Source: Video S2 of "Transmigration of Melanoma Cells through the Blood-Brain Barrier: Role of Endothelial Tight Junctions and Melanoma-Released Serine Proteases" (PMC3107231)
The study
The authors use a culture model of the blood-brain barrier, in which melanoma cells are placed on confluent layers of brain endothelial cells, to study how the tumour cells interact with this barrier and whether and by what route they cross it.

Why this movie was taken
It is one of two time-lapse films made to follow individual melanoma cells over time. Human A2058 melanoma cells (10^6 per 6 cm dish) were plated onto a confluent layer of hCMEC/D3 (D3) human brain endothelial cells, with no drug or gene knockdown mentioned, and kept at 37°C. It is a single phase contrast view from above; there are no fluorescent markers, so depth is not shown directly. The numbers 1, 2 and 3 were added by the authors to mark melanoma cells discussed in the text. One image was taken every 5 min; 1 s of video is 50 min of real time. The file has 69 frames, about 5.7 h if each is one image. The delay between plating and the first frame is not stated. No clock or scale bar is visible.

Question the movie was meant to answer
How do the shape, position and appearance of the numbered melanoma cells change over time on the endothelial layer, and do the cells behave alike?

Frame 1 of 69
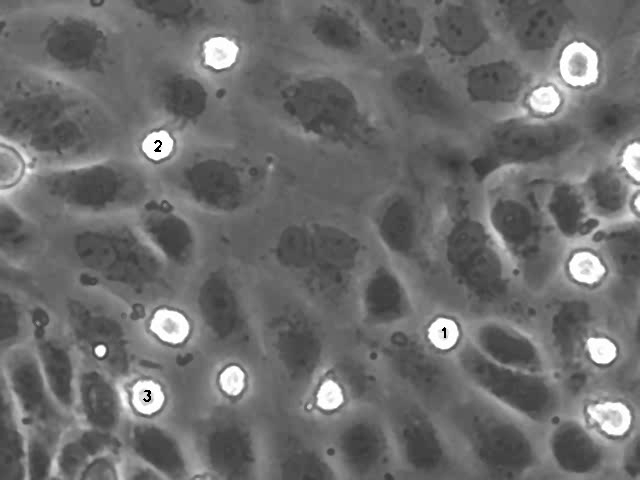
The film shows a simplified blood-brain barrier: a confluent sheet of hCMEC/D3 brain endothelial cells with human melanoma cells on top. In the brain, such endothelium lines the capillaries, where tight junctions (claudin-5, occludin) and VE-cadherin adherens junctions seal the gaps between cells. An arrested tumour cell must attach, then open a junction, pass through an endothelial cell body or damage the layer. The movie asks whether individual melanoma cells do this, and whether they behave alike.

At this point the endothelial cells are well spread and flat, with dark, granule-flecked nuclear regions and thin cytoplasm that leaves most borders hard to trace. No obvious gaps appear, though phase contrast cannot show whether the junctions are tight. Melanoma cells 1, 2 and 3 are compact and nearly spherical, and their thickness makes them strongly refractile. They have probably settled but not yet spread, so their contact with the endothelium is likely small. A few unnumbered bright cells are already teardrop-shaped or uneven at the edge, which suggests early protrusion and that the population is not synchronous. Without a label, an occasional bright round cell could instead be a dividing or detaching endothelial cell. Loss of refractility will mean flattening, which could occur on, between or beneath endothelial cells.

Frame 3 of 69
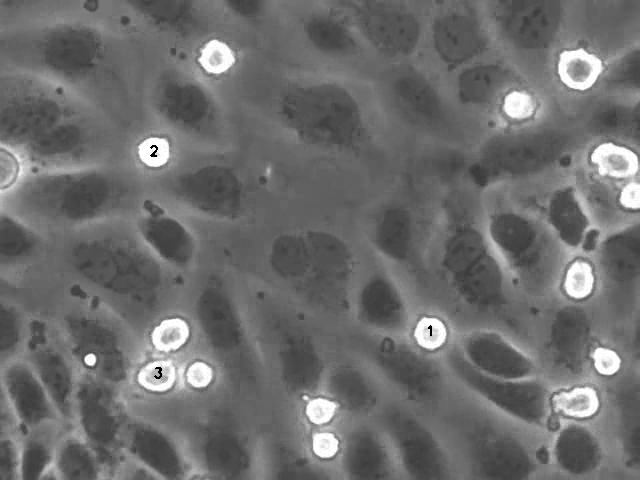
The melanoma cells are still in a loose, exploratory phase of attachment on an endothelial sheet that stays continuous. After allowing for a small drift of the whole field, cell 3 moves about one cell diameter, mostly in the first 5 minutes, and becomes oval with a blunt side. A smaller neighbour also approaches, so they now form a close trio with the cell above. Such quick displacement without flattening suggests weak, easily renewed adhesions, with amoeboid movement or passive rolling both possible. Cells 1 and 2 stay round and highly refractile, and shift little relative to the endothelium.

Near cell 1, an unnumbered melanoma cell repeatedly redirects a blunt lobe, probably through actomyosin-driven blebbing that probes the surface below. Another round cell appears beside the small spiky one; it probably settled from the medium, though division cannot be excluded. No numbered cell shows signs of entering the layer.

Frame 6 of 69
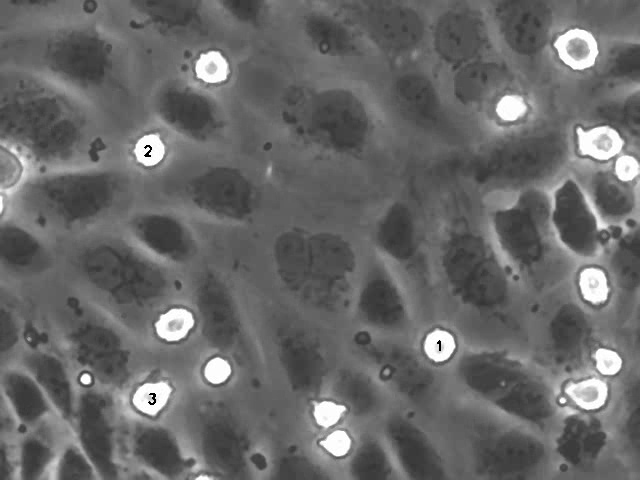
Cell 3 is moving from loose contact toward polarised protrusion: it turns its long axis over about 10 minutes, then in the last 5 becomes angular with pointed corners, probably from actin-driven extensions gaining a hold on the endothelium. The small neighbour first nestles into the notch between the other two cells; then the trio breaks up in those same last 5 minutes, as cell 3 itself moves off by about three-quarters of a diameter and the neighbour shifts slightly the other way. Their contact was therefore not firm adhesion, and cell 3 can still travel. Cell 1 shifts about half a diameter but, like cell 2, remains round and refractile. The unnumbered pair is also growing pointed ends, and other cells keep reshaping lobes into tapered tips.

The layer itself is active. Beside cell 1, a sharp-edged dark cell spreads with a ragged margin, while a smooth dark cell farther away becomes lobed, perhaps by blebbing or injury. A pale patch opens beside another dark cell, suggesting local retraction, though a thin lamella is possible. These cells could be endothelial or already-flattened melanoma; no numbered cell has entered the layer.

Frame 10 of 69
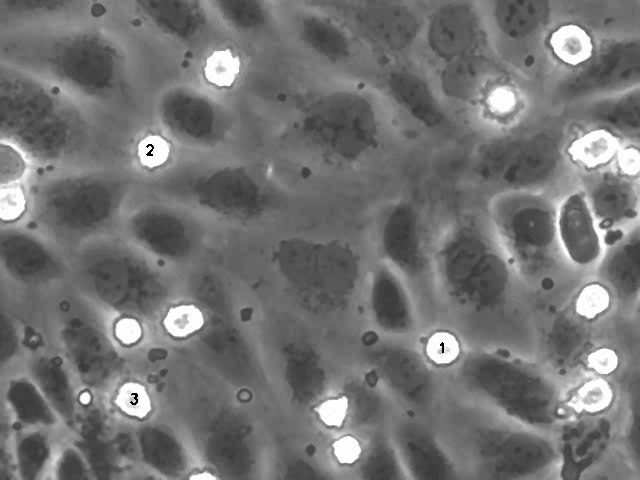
Cell 3 is still testing its footing: it slides about half a diameter in the first 5 minutes, draws out a sharp point by 10 minutes, then pulls it back to a blunt corner. Its protrusions are probably actin-driven but fail to form lasting adhesions. Its small neighbour stays round for 10 minutes, then jumps back between the other two cells and beyond, about three diameters in 10 minutes. That speed without spreading favours rolling or medium flow over crawling.

An unnumbered melanoma cell far above cell 1 has gone further: a thin, ragged skirt surrounds its still-bright centre, suggesting early spreading. Cells 1 and 2 remain spherical and nearly stationary, so the population is diverging.

The pale patch noted earlier now looks more like thin cytoplasm than a gap, because that dark cell has broadened around a visible nucleus. Its angular neighbour smooths into a rod, while the lobed cell near the margin becomes branched, through contraction or injury. No numbered cell has entered the layer.

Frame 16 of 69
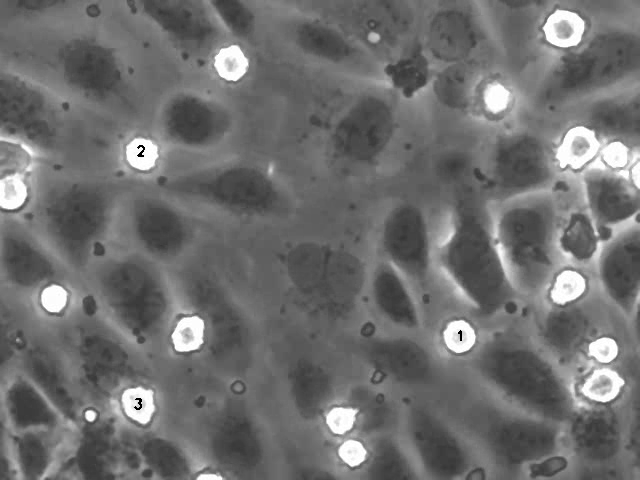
The endothelial layer is now changing more than the numbered melanoma cells. The rod-shaped cell holds its shape for about 5 minutes, then pales, shrinks and roughens into a crumpled remnant. This favours injury and probably death over simple contraction, though without a death marker apoptosis is only a guess. Farther up, an elongated cell condenses into a grape-like cluster, a similar collapse. Near the margin, the branched body breaks away and leaves a granular cell in place. Since it arose where that cell had become lobed, it was probably material the cell shed, or loose debris; either way the cell itself persists.

Between cell 1 and the rod, a broad flat cell draws in over about 20 minutes to a thicker spindle with sharp, refractile edges. Actomyosin contraction is likely and could strain its junctions, but no clear hole opens.

Cell 3 stays angular and nearly in place, suggesting firmer hold, while its small round neighbour keeps moving away. Cell 2 shifts only slightly; cell 1 slides nearly a diameter in the last 10 minutes, and both remain spherical. No numbered cell lies at these collapse sites, so the movie does not show that melanoma cells cause them.

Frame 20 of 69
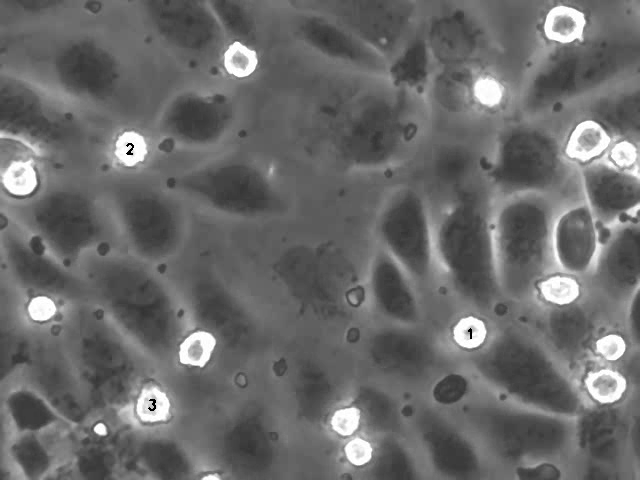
The collapsed cell beyond cell 1 was not a dead remnant, as I suggested earlier. It re-expands within 5 minutes into a smooth oval, then grows slowly and gains a bright rim. Its membrane must have been intact enough to re-inflate, so reversible cortical contraction fits, though osmotic swelling of an injured cell, with the small bright inclusions as vacuoles, cannot be excluded. Phase contrast does not tell whether it is endothelial or melanoma.

The neighbouring contracted spindle relaxes too: its refractile edges fade, mostly in the last 5 minutes, which probably reflects falling actomyosin tension. The grape-like cluster draws into a tapered shape but stays granular.

The melanoma cell beside the re-expanding oval elongates and becomes pointed, while the one far above cell 1 loses its skirt, so that early spreading was reversible. Cells 1 and 2 remain round and slide less than a diameter. Cell 3 is held less firmly than I suggested: while redirecting its corners, it swings about half a diameter one way and then almost a full diameter back in the last two 5-minute steps. None of the three has flattened or entered the layer.

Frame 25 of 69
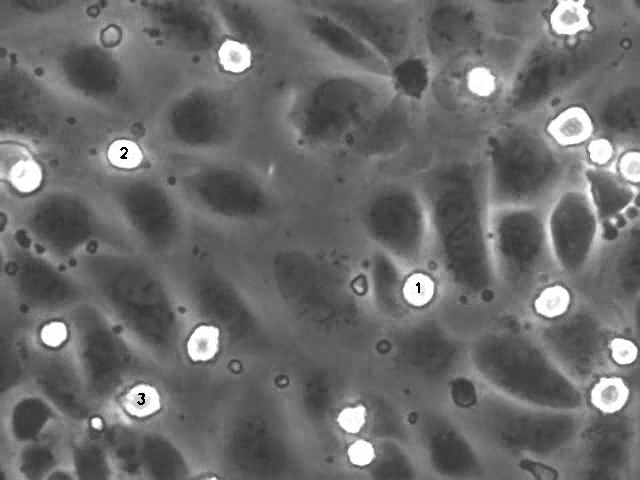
Cell 1 abruptly leaves its place. It holds nearly still for 20 minutes, then moves about two and a half diameters in the last 5 and stops against a narrow dark cell, overlapping its flank. It remains round and highly refractile throughout, so weak adhesions probably gave way to rolling or medium flow; fast amoeboid movement is possible. Landing over a cell edge is not evidence of junction opening.

The re-expanded oval keeps spreading: it lengthens, forms pointed ends and loses much of its bright rim as its inclusions fade. This favours recovery from contraction over terminal swelling. Its neighbour meanwhile shortens, so tension may be redistributing between them.

The grape-like cell condenses into a compact, spiky body with fine radiating strands, possibly retraction fibres; death or extrusion is plausible but unproven.

Cell 3 redirects its point repeatedly and edges away from a pale strip at its rear, then springs back about three-quarters of a diameter in the last 5 minutes. It therefore behaves as if loosely tethered, perhaps by an adherent tail, and not rigidly anchored. Cell 2 becomes oval only in the last 5 minutes, still bright. A melanoma cell near the upper margin sprouts several spikes, probably actin-based. None of the numbered cells visibly enters the layer.

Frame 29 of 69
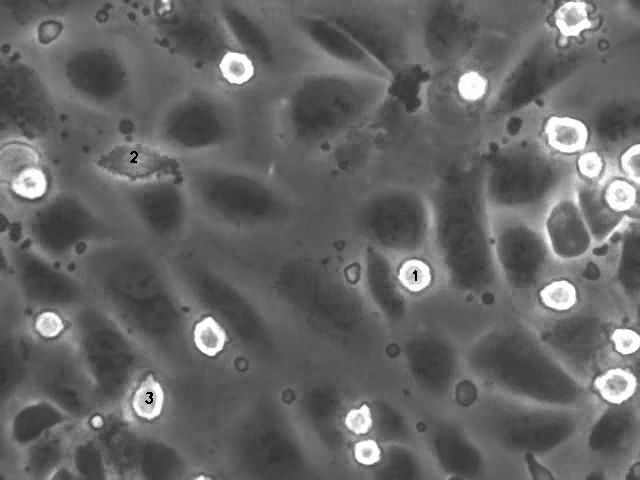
Cell 2 is the first numbered melanoma cell to commit to spreading. It puts out small protrusions within 5 minutes, has lost about half of its refractility by 10, and by 20 has lost about three-quarters and is a thin, granular spindle about twice its former length with a ragged, beaded margin. Actin-driven protrusion and new adhesions probably outcompeted cortical tension. Its sharp outline fits spreading on the endothelium or wedging between neighbours, and phase contrast cannot separate these. Injury could also dim a cell, but the coordinated elongation makes it less likely.

Cell 1 slides just over a diameter toward the adjoining dark cell, then returns partway, still round, so its hold remains weak. Cell 3 turns its point around and elongates in place, still bright.

The recovery I inferred for the re-expanded oval is not lasting: it shortens, loses its pointed ends and regains a bright rim and inclusions, consistent with renewed contraction or stress. The compact spiky cell becomes lobed in the last 5 minutes, possibly fragmenting.

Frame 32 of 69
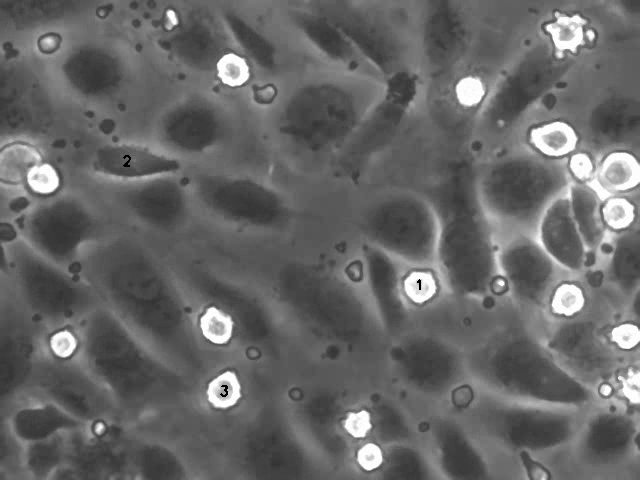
Cell 2 moves from early spreading to looking like part of the layer. It loses its remaining refractility within 10 minutes while its edge is still beaded, the beads shrink meanwhile, and by 15 minutes it is a mostly smooth, phase-dark spindle close to its neighbours in tone. Surface blebs or short protrusions are probably being absorbed as adhesions consolidate. This makes injury less likely and fits intercalation, but flattening on top would look similar, so crossing is not shown.

Cell 3 abandons its site: its point swings round, then it travels over two diameters that way, mostly in the middle 5 minutes, and stops blunt and bright near another melanoma cell. The anchorage I inferred was therefore weak or reversible. Protrusion-led crawling is possible, but passive displacement could contribute. Cell 1 remains round and shifts only slightly.

The oscillating oval flattens again in the last 10 minutes, losing its inclusions against its neighbour, consistent with reversible contraction. A melanoma cell near the margin abruptly becomes spiky, possibly blebbing.

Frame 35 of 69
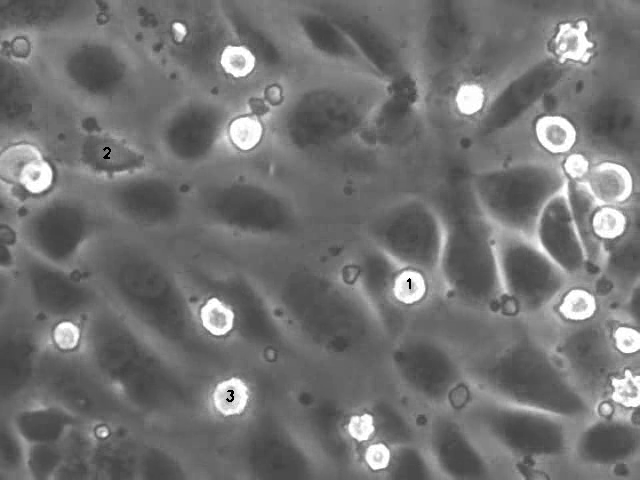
Cell 2 has not settled in one place: it begins to move through or over the layer. It stays mostly smooth-edged for about 10 minutes, then shortens as one pointed end draws in while the opposite end holds; in the last 5 minutes it becomes ragged again and pales, ending roughly a quarter shorter. Its centre has by then shifted about two-thirds of a rounded-cell diameter toward the held end, as in the rear retraction of a crawling cell. Cortical contraction, with renewed blebbing or short protrusions, probably loosens its attachment at that rear. It does not regain the refractility of a rounded cell, so it remains thin, but my earlier reading of consolidation was premature. Its paler tone could mean further thinning or a position under other cytoplasm, which phase contrast cannot resolve.

Cell 3 withdraws its point and rounds up with a scalloped edge, while cell 1 stays round and shifts only slightly. A blurred cell appears above the focal plane near cell 1, and 5 minutes later a new round melanoma cell sits among debris elsewhere. They may be the same cell, and late settling would help explain the differing stages.

Beyond cell 1, several dark cells become more angular with brighter borders, and one above narrows into a spindle, consistent with contraction without a clear gap.

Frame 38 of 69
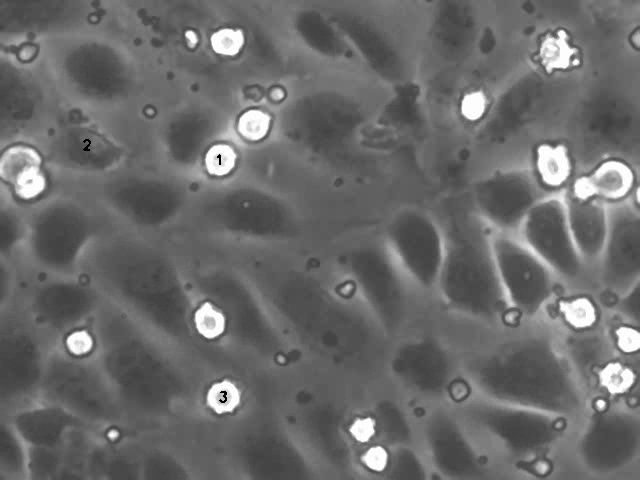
Cell 1 gives up its site altogether. After a half-diameter shift in the first 5 minutes, it covers nearly four diameters in the next 5 and almost three more in the last, ending beside another round melanoma cell. It stays spherical and bright, so its adhesions were easily broken; rolling is likely. A bulk current is less clear, because cell 3 barely moves and a round cell near the margin leaves the other way. No hole is visible where cell 1 had rested.

Cell 2 keeps crawling, about two-thirds of a rounded-cell diameter farther the same way, with its front advancing and its rear drawing in. Its spikes meanwhile shrink over 10 minutes, and its outline then nearly blends with the layer except for one thin bright edge at the rear. Its raggedness was therefore a passing stage of movement and not detachment. Further flattening, intercalation or passage beneath endothelial cytoplasm could all look like this.

The dark cells beyond cell 1's old site narrow into teardrops with broader bright borders, consistent with contraction; opened junctions remain unproven. The spindle above instead fades and broadens, suggesting relaxation.

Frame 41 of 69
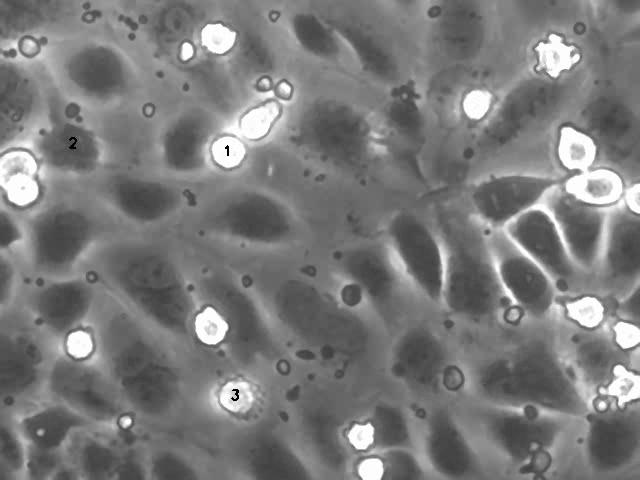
Cell 3 now begins to spread, about 75 minutes after cell 2 did. It stays compact for the first 5 minutes, shows a faint fringe by 10, and by 15 has a thin, beaded skirt on one side of its still-bright body. Blebs or actin-driven protrusions are probably gaining adhesion there. Because cell 2 passed through a similar beaded stage, the two may share a sequence but start at different times, although an earlier skirt on another cell was withdrawn.

Cell 2 advances another half diameter and shortens into a broad, dark polygon, losing its sharp bright edge mostly between 5 and 10 minutes. It has now shifted about two rounded-cell diameters since it first looked smooth and dark, so blending in has not stopped its movement. It now resembles the nuclear regions of its neighbours, which strengthens the case for intercalation or passage beneath cytoplasm, but depth remains unknown.

Cell 1 stays round, while its touching neighbour elongates away from it. The dark cells near the margin become more wedge-shaped, consistent with continuing contraction; only part of their brighter borders reflects the higher contrast of the last image.

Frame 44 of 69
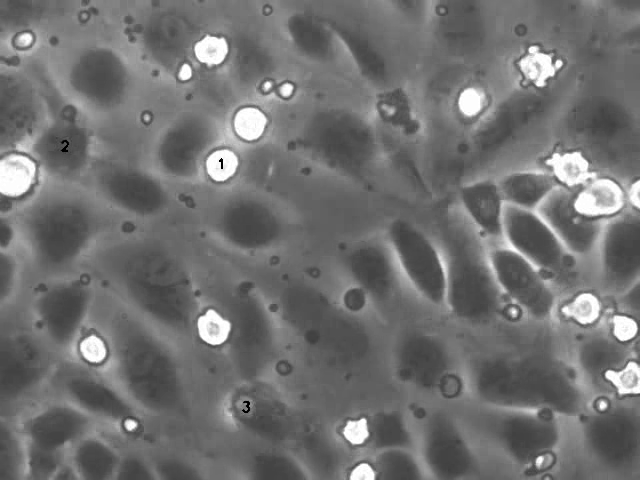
Cell 3 now commits to spreading and follows much the same course as cell 2. It dims markedly within 5 minutes, has lost most of its refractility and extended a dark granular body on the side of its earlier skirt by 10, and by 15 is a ragged, flat oval with only a bright rim at its rear. The skirt's adhesions probably held and let actin-driven spreading overcome cortical tension. Its outline is still distinct, and whether it lies on or within the layer is unresolved.

Cell 2 stays dark and blended with its neighbours. Cell 1 remains spherical, slides about half a diameter and separates from its neighbour, which rounds up again, so their contact was weak.

Near the margin, what looked like one broad dark cell resolves within 5 minutes into two, one briefly ragged before smoothing into a wedge. Two overlapping cells drawing apart by contraction is likely; division is less so, as no rounding preceded it. A pointed melanoma cell beside them becomes spiky.

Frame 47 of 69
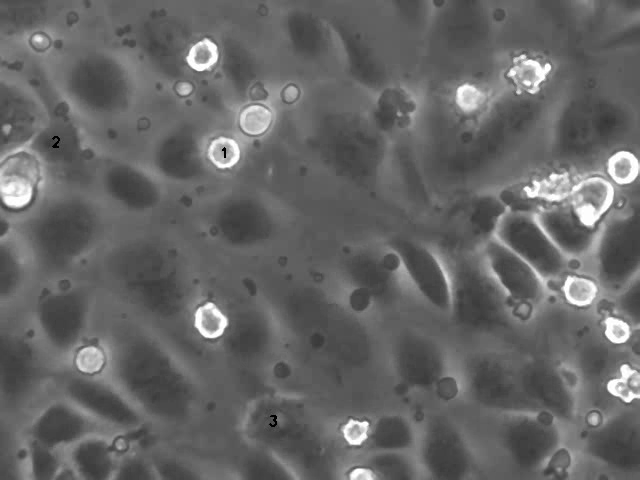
Cell 3 consolidates its spreading: it keeps extending away from its old rear, and by 10 minutes it is broad and dark, with most of its bright rim gone. By 15 minutes only a faint scalloped margin separates it from the layer. Adhesions are probably maturing as blebs are absorbed, as in cell 2, which stays blended. Both could still lie on, within or beneath the endothelium. Cell 1 remains round; its duller centre partly reflects lower image contrast.

Near the margin, two dark cells break down. The one touching the spiky melanoma cell turns lumpy within 5 minutes, then shrivels to small remnants; the adjoining wedge crumples into a lobed clump. Strong contraction with blebbing is likely, though an earlier collapse reversed, so death is unproven. Meanwhile the spiky cell stretches into a frothy strip over the site. Here, a melanoma cell does adjoin a collapse, but whether it caused damage, exploited freed space or is itself blebbing is unclear. The collapsing cells might also be flattened melanoma.

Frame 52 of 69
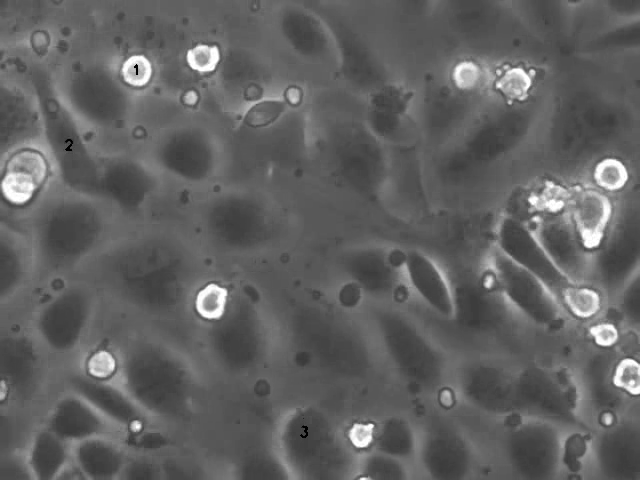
Cell 2 shows that its blended state was neither fixed nor inert: over 25 minutes it draws out steadily into a long, smooth, phase-dark spindle between neighbours. Renewed protrusion probably lets it crawl within or under the layer, though movement across the top is not excluded. Cell 3 keeps consolidating: its scalloped margin smooths over the last 10 minutes as it narrows and shifts about a diameter away from its old rear, leaving a dark body much like the surrounding cells.

Cell 1 lags behind. It travels about four diameters in the first 10 minutes, then rests, still spherical, so its adhesion remains weak. Its former neighbour instead turns oval, dims and becomes a small pointed lens, probably an early stage of spreading.

Near the margin, the lobed clump flattens into a ragged patch within 5 minutes and fades into the layer; re-spreading fits a reversible collapse, though disintegration is possible. The other collapsed cell, beside the frothy strip, re-emerges as a ragged dark body by 20 minutes, then pales and shrinks in the last 5, so it has not simply vanished. The strip itself compacts, and its role remains unclear.

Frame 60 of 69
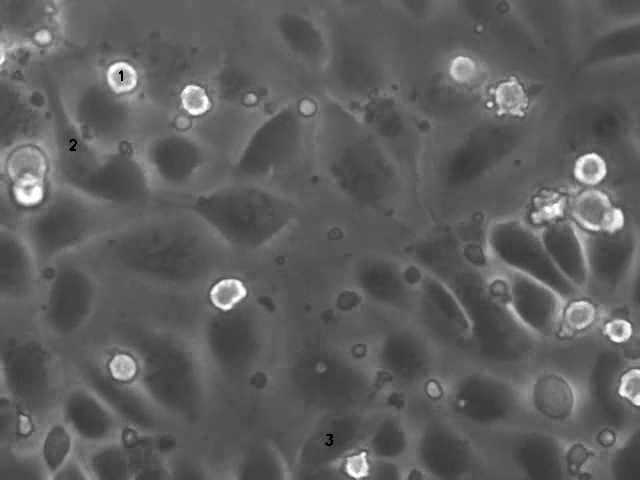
Cell 2 now becomes hard to tell from the endothelium, whereas cell 3 stays as dark as its neighbours' nuclear regions. Cell 2's spindle fades until a thin dark process leads into a body that merges with its neighbour, so it is probably thinning or overlapping that cell. Cell 3 loses most of its pale margin over the first 25 minutes, then shifts most of a diameter and ends as a narrow dark lens beside a round melanoma cell. Intercalation or passage beneath cytoplasm would fit both, but flattening on top cannot be excluded. Cell 1 stays spherical and moves little.

Its former neighbour, the small lens, darkens where it lies within 10 minutes, extends along its edge over the next 5 and is a smooth dark wedge by 20. This continuity favours rapid spreading without a beaded stage, although an endothelial cell below could add to the wedge.

Near the margin, the remnant beside the frothy strip swells into a smooth oval within 5 minutes, crumples by 15 and is gone by 25, while the flattened clump next to it smooths into a small dark wedge. Repeated contraction fits better than simple disintegration. Elsewhere, a whole ragged dark cell shrinks and rounds into a pale, smooth oval within about 20 minutes, possibly swollen by injury, though a reversible collapse like the earlier one is as likely. The dark cells near the frothy strip tighten into bright-edged teardrops, suggesting sustained tension without a clear gap.

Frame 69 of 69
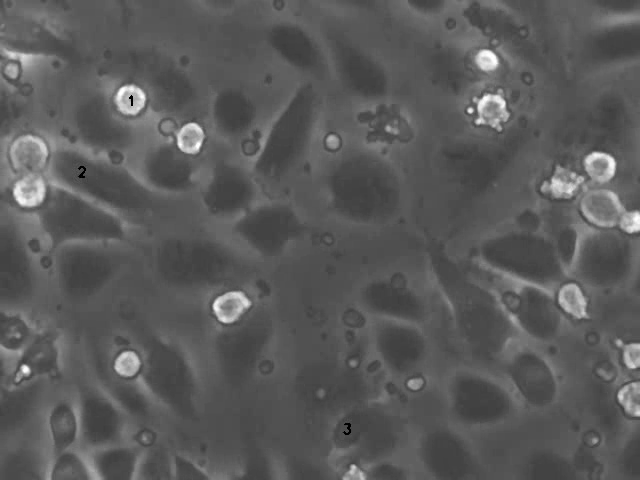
The two melanoma cells that spread still resemble the layer as filming ends, while cell 1 remains a bright, unspread sphere that shifts less than a diameter. Cell 2 withdraws its thin process within 15 minutes, and by 20 it can no longer be separated from the neighbour it touched: one smooth, blunt, dark spindle covers the neighbour's place, with cell 2's number at one end. Overlap above or below the neighbour would explain this, as would close apposition, so its final shape is uncertain. Cell 3 stays traceable as a narrow dark lens with a pale edge, then shortens to a small oval in the last 10 minutes; its fading at the end partly reflects falling image contrast. Intercalation or passage beneath cytoplasm is plausible, but their depth and route remain unproven. Cells 1–3 clearly differ in timing or capacity, despite sharing the same layer.

The layer keeps remodelling. Beyond cell 2, a diamond-shaped cell compacts and becomes ragged, then resolves within 5 minutes into two close bodies that smooth by the end. Division with little rounding is possible, as is separation of overlapping cells. Near the margin, one teardrop broadens as its neighbour narrows. The pale oval darkens but keeps its smooth outline, so my suggestion of swelling injury is weaker. Elsewhere, a dark cell crumples into ragged lobes. No clear gap opens beside a numbered cell.

